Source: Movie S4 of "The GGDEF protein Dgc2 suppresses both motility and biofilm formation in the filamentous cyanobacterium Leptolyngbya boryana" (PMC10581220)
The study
The authors compare a laboratory strain with strains lacking dgc2, a gene encoding a GGDEF-domain protein (a putative cyclic di-GMP synthetase). They examine single filaments, colony patterns on solid medium and biofilms.

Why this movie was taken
It is part of the basic description of collective behaviour in the dgc2 deletion strain (Δdgc2), grown on BG-11 agar; colony patterns were typically examined about 9 to 12 days after inoculation. Two regions were cut from one longer, low-magnification time-lapse (1.25× objective) and placed side by side: A, labelled "Comet" (left), and B, labelled "Disk" (right). The labels are the authors' names for two categories of high-density filament cluster. No fluorescent marker is used; images are greyscale, and denser masses of filaments look darker. Each panel has a printed clock, running from 0 to 61 min, about 1 min per frame. The two excerpts may not start at the same moment of the original recording. Scale bars 0.5 mm.

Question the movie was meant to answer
How does each of the two types of dense cluster behave over about an hour, in position, shape and internal movement?

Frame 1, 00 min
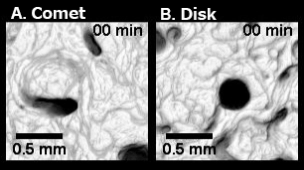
Leptolyngbya boryana grows as chains of cells, and on agar whole filaments can glide along their long axis. In related filamentous cyanobacteria, gliding involves type IV pili-like machinery and secreted polysaccharide slime; filaments that meet tend to align and follow shared trails. Cyclic di-GMP commonly favours attachment over movement in bacteria, so losing Dgc2, a putative synthetase, probably shifts this balance, though these panels contain no parental strain for comparison. The movie asks whether dense Δdgc2 clusters travel, hold shape or circulate internally.

At the start, the filaments are already sorted into compact masses set in a sparse meshwork of thin, curved bundles, the likely routes for gliding. The comet, nearly 0.5 mm long, packs its filaments most densely at a blunt, rounded end and thins toward the other, where it joins a faint arc of aligned filaments looping above it. That polarity suggests a head and a trailing tail, and the arc may be its earlier path. A smaller elongated cluster nearby is also blunt-ended. The disk's filaments form a sharply bounded, nearly circular mass about 0.33 mm across with no obvious head, as expected if they coil around a centre. One frame cannot show movement, and the disk is too dark to reveal its internal arrangement.

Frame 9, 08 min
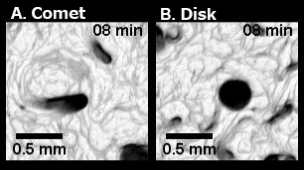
The comet travels as a unit, blunt end first, confirming the head and tail polarity suggested earlier. Its mass advances about 0.12 mm in 8 min, roughly 15 µm/min, and the tail follows, so it is relocating rather than merely stretching forward. The smaller blunt-ended cluster nearby moves at a similar pace, so directed travel is not peculiar to one mass. Most filaments in each cluster are probably gliding the same way, held together by side-to-side contact and shared slime, though single filaments are not resolved. The comet's head also veers toward the side where the faint loop lies, as if following a curved course around it.

The disk stays in place, but its rim does not stand still. Shallow corners and flats in the outline, and a paler patch just inside the edge, shift counterclockwise together at about 7° per min. The rim filaments are therefore probably circling as a body, about 20 µm/min at this radius, which would turn gliding into rotation instead of travel. The dark centre still hides its own motion. Beside the disk, a dense bundle at its lower margin pulls away, so nearby filaments are free to glide.

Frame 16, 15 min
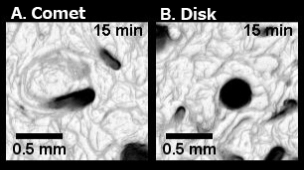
The comet keeps gliding as a coherent, polarised body while bending its course. It advances about another 0.1 mm in 7 min, still near 15 µm/min, and its long axis swings roughly 10° further toward the looped bundles as the tail follows. This steady pace suggests sustained, coordinated gliding with few filaments reversing.

The comet is also asymmetric: its filaments are densest along the loop-facing flank and more diffuse on the outer side. The smaller cluster is likewise darker along its left flank and turns left as it travels, and a little cluster near the disk swings left by about 40°. A shared turning bias is possible, perhaps from filament curvature or helical gliding, but pre-existing trails could also steer these groups.

The disk's rim goes on turning counterclockwise at about 7° per min, carrying its slight bulges and flats with it while the centre and diameter hold. A stationary cluster can thus be a moving one: filaments that follow one another around a closed course gain no net distance. A small clump on a thin strand reaches the disk's margin at about 11–13 min, so filaments may join as it turns, although no growth is visible.

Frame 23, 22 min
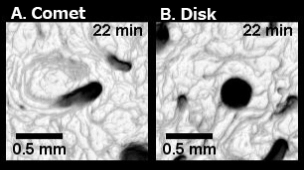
The comet keeps gliding as one polarised mass, its blunt head advancing about another 0.1 mm in 7 min (near 15 µm/min) and its axis turning nearly 10° further left. Its filaments stay densest along the inner, left flank. The smaller cluster keeps pace and bends visibly: its head has turned left while its rear still points along the older heading. Its filaments therefore probably follow one another around a curve, rather than the cluster pivoting rigidly. Left turning in both, together with a little cluster near the disk, strengthens the case for a shared bias.

The comet's head now passes outside the faint loop, so it is not simply retracing that track. Trails may still influence it, but a self-generated turn fits better.

The disk's outline keeps shifting counterclockwise. A flat that began near the right-hand side at the start has been carried over the top to the left by now, almost half a turn in 22 min. The disk stays within about 30 µm of its starting place and compact meanwhile, so rotation, not stalling, best explains why it goes nowhere on agar that lets its neighbours glide 0.1 mm.

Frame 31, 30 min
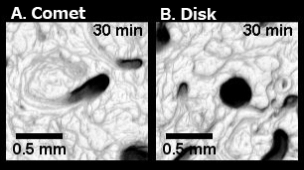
The comet keeps gliding as one polarised body at a steady pace, near 15 µm/min over 8 min, and its axis turns about 8° further left, the side on which the loop lies. The smaller cluster travels at a similar speed and has straightened, its rear swinging onto the head's new heading. This supports filaments following one another around a bend. The large elongated cluster below the disk also hooks left as its head advances, although the little cluster left of the disk now runs nearly straight. A slender bundle to the disk's right curls the other way, its dense head circling clockwise into a ring about 0.1 mm wide. The left bias is therefore not shared by all groups.

The disk keeps turning counterclockwise, at roughly 5° per min by its outline, and looks slightly more angular. From about 23 min a thin strand comes off its lower margin, and a dense segment on it runs outward at about 27 µm/min. The strand leaves in the direction the rim is moving there, so filaments are probably being shed tangentially, although the disk does not measurably shrink. Clusters and bundles thus seem to exchange filaments.

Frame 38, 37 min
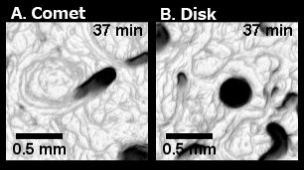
The comet keeps gliding as one polarised mass, its head advancing about 0.1 mm in 7 min (near 15 µm/min) while its axis turns only about 3°, so the leftward bend is intermittent rather than a fixed curvature. Its path runs wider than the loop on its left. Behind the departing tail, thin bundles are exposed as a fuller set of concentric arcs, probably filaments that follow one another in a closed course without packing densely.

The smaller cluster swings left by about 20° as it leaves the region, and the large cluster near the disk hooks further left, its body now S-shaped.

The disk holds its position and diameter, its outline rounder again. Some notches in its rim still creep counterclockwise at about 5° per min, while a bulge near the top stays put, so the turning is harder to follow here. The dense segment that left its margin has reached the neighbouring bundles and the strand behind it has faded, as expected if a group of filaments departed. The curled bundle has glided out of its ring instead of recruiting others, and a dense head is starting to bend again nearby. Such coils can be passing turns, not only disk seeds.

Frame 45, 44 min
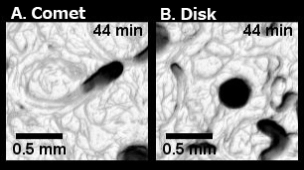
The comet keeps gliding as one polarised body, but its left turn has stopped for now. Its head advances about 0.11 mm in 7 min (near 15 µm/min), and the tail keeps up on an almost unchanged axis, so body length is conserved. The head is approaching the faint bundles behind the departing smaller cluster, which might be guiding it, though this is a guess. The arcs behind the comet persist, their lower strands running into its tail, so loose filaments still connect the loop with the cluster that passed it.

Left turning remains strong near the disk. The little cluster swings left after running nearly straight, and the large one now heads left, its rear still bent along the earlier course, as expected if filaments follow one another. A thin bundle close by curls the opposite way, clockwise into a hook, so turning direction differs between groups.

The disk does not travel or change size. Notches and corners in its rim move counterclockwise at about 5–6° per min, so the slight angularity of its edge is itself a tracer of filaments circling. Motion deeper inside is still out of sight.

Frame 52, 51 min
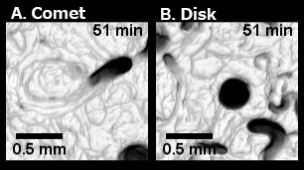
The comet still glides as one polarised body, its head advancing about 0.1 mm in 7 min (near 15 µm/min), but it now bends the other way. The head has turned about 10° right while the tail keeps the older heading, giving a gentle curve along the body, as expected if filaments follow those ahead. The left flank remains densest, so uneven packing does not by itself set the turning direction, and the shared left bias is only a tendency. The head also veers away from the departing smaller cluster's leftward course, weakening my guess that its trail guides the comet. Behind it, a small dense clump glides back along the loop's lower arc, against the comet's direction. Sparse filaments therefore use the loop both ways and outlast the comet's passage.

Near the disk, the large cluster's head advances about 0.1 mm, passing below the disk as it turns left, and a slender bundle curls left until nearly closed. Another, coming from the right, bends rightward into a U.

The disk keeps its position and diameter, its outline still moving counterclockwise at roughly 5–6° per min. Its filaments are confined while circling at the rim.

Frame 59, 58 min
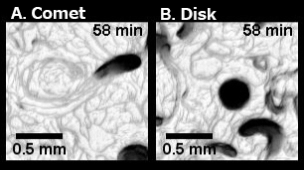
The comet keeps gliding as one polarised mass, its head advancing about 0.1 mm in 7 min (near 15 µm/min). Its axis swings nearly 10° further right as the tail falls in behind the new heading, so the reversal of turn is sustained rather than a wobble. The looping streams it left behind still form concentric arcs, so sparse filaments keep a closed arrangement without condensing into a large mass.

Near the disk, the large cluster bends further left into an open arch, its rear following the curve and a wide gap separating head from rear. The cluster below it bends right, another exception to the left bias. Above, the slender bundle that curled left closes into a small ring. In the related cyanobacterium Pseudanabaena, clusters whose head meets their tail on a circular orbit can develop into rotating disks [PMC8365994], so this is a plausible first step. The little cluster left of the disk reaches a denser mass; whether they merge is unresolved.

The disk keeps its position and round outline while its rim goes on shifting counterclockwise, at about 6° per min. A paler patch recurs inside its lower edge and moves the same way.

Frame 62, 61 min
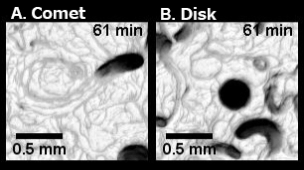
The comet is still gliding as one polarised mass at the end. Its head gains about 0.03 mm with the tail following, and its last view repeats the one before, so the true interval is nearer 2 min and the pace has not dropped. Over the hour it covers roughly 0.9 mm of path at about 15 µm/min. Its filaments must mostly keep a common direction while the group steers left, then right.

The large cluster near the disk steers further left, its rear following the bend across an open gap. Its filaments pack densest on the outer, right flank during this left turn, further evidence that packing does not set turning direction. Nearby, the ring of thin filaments has tightened to about 0.15 mm and is filling in, whereas the earlier one uncoiled.

The disk ends near where it began, still about 0.33 mm across, after its outline has drifted counterclockwise throughout, about one turn in an hour. Rotation is thus seen at the rim, where the implied 15–20 µm/min matches or slightly exceeds the comet's pace. Similar gliding probably drives both clusters, straight in one and around a closed course in the other. The opaque centre remains unread.

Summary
Filaments of Δdgc2 *Leptolyngbya boryana* sort into dense clusters within a sparse mesh of gliding bundles, and the clusters behave in two ways. The comet travels: its filaments form a polarised body about 0.5 mm long that moves blunt head first from 0 to 61 min. It covers roughly 0.9 mm at a steady 15 µm/min, bending left until about 37 min and right from about 45–51 min, with its tail following the head's course. Most filaments probably glide the same way, held together by contact and slime, as inferred from related cyanobacteria. The disk stays put and turns: its filaments remain packed in a near-circle about 0.33 mm across, while features of its rim move counterclockwise throughout, about 5–7° per min or roughly one turn in an hour. Gliding in a closed course thus replaces travel. Sparse bundles loop, curl and disperse, and some appear to join or leave the disk. Without the parental strain, none of this can be assigned to loss of Dgc2.

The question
The movie answers most of this. The comet relocates steadily and keeps its head, tail and approximate length while bending (0, 15, 37, 51 and 61 min). The disk keeps its place, diameter and round outline over the same clock range, apart from slight angularity. That angularity is informative: corners, flats and a paler patch at the edge are carried counterclockwise, most clearly at 0–22 min and again after 37 min. At the rim this means 15–20 µm/min, close to the comet's speed. Between 30 and 37 min the turning is harder to follow. Rotation is seen only at the edge; the centre is too dark to show whether it turns as one body. A travelling ripple in the edge is not strictly excluded, but in other recordings of this strain, disks with visible internal texture turn in the same direction as their outline. In Pseudanabaena, similar disks rotate, faster in µm/min away from the centre [PMC8365994]. Within the comet, the coordinated advance implies largely shared direction, though single filaments cannot be followed.

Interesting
First, clusters often turn left. The large one near the disk swings from heading up and right at 15 min to left and slightly down at 61 min. The comet's later right turn, a cluster below the disk and bundles coiling clockwise beside it show that this is only a tendency, and Pseudanabaena disks rotate either way in similar numbers [PMC8365994]. Confidence in a bias is low. Scoring turns in many clusters, and on fresh agar without trails, would test it.

Second, the disk seems to exchange filaments while it turns. A small clump reaches its margin at about 11–13 min, and from 23 to 35 min a dense segment runs outward from its lower edge, in the direction the rim moves there. I am fairly sure of the movements, less sure that the filaments came from inside. Sparsely labelled filaments would settle it.

Third, closed courses appear at several densities. Concentric streams beside the comet persist to 61 min, with a clump moving back along them against the comet's direction at 44–55 min. A thin bundle near the disk closes into a ring by 58 min and fills in, whereas an earlier ring uncoiled between 31 and 35 min. Rings might seed disks if they recruit filaments; this is a guess. Longer, higher-magnification recordings could follow their fates.

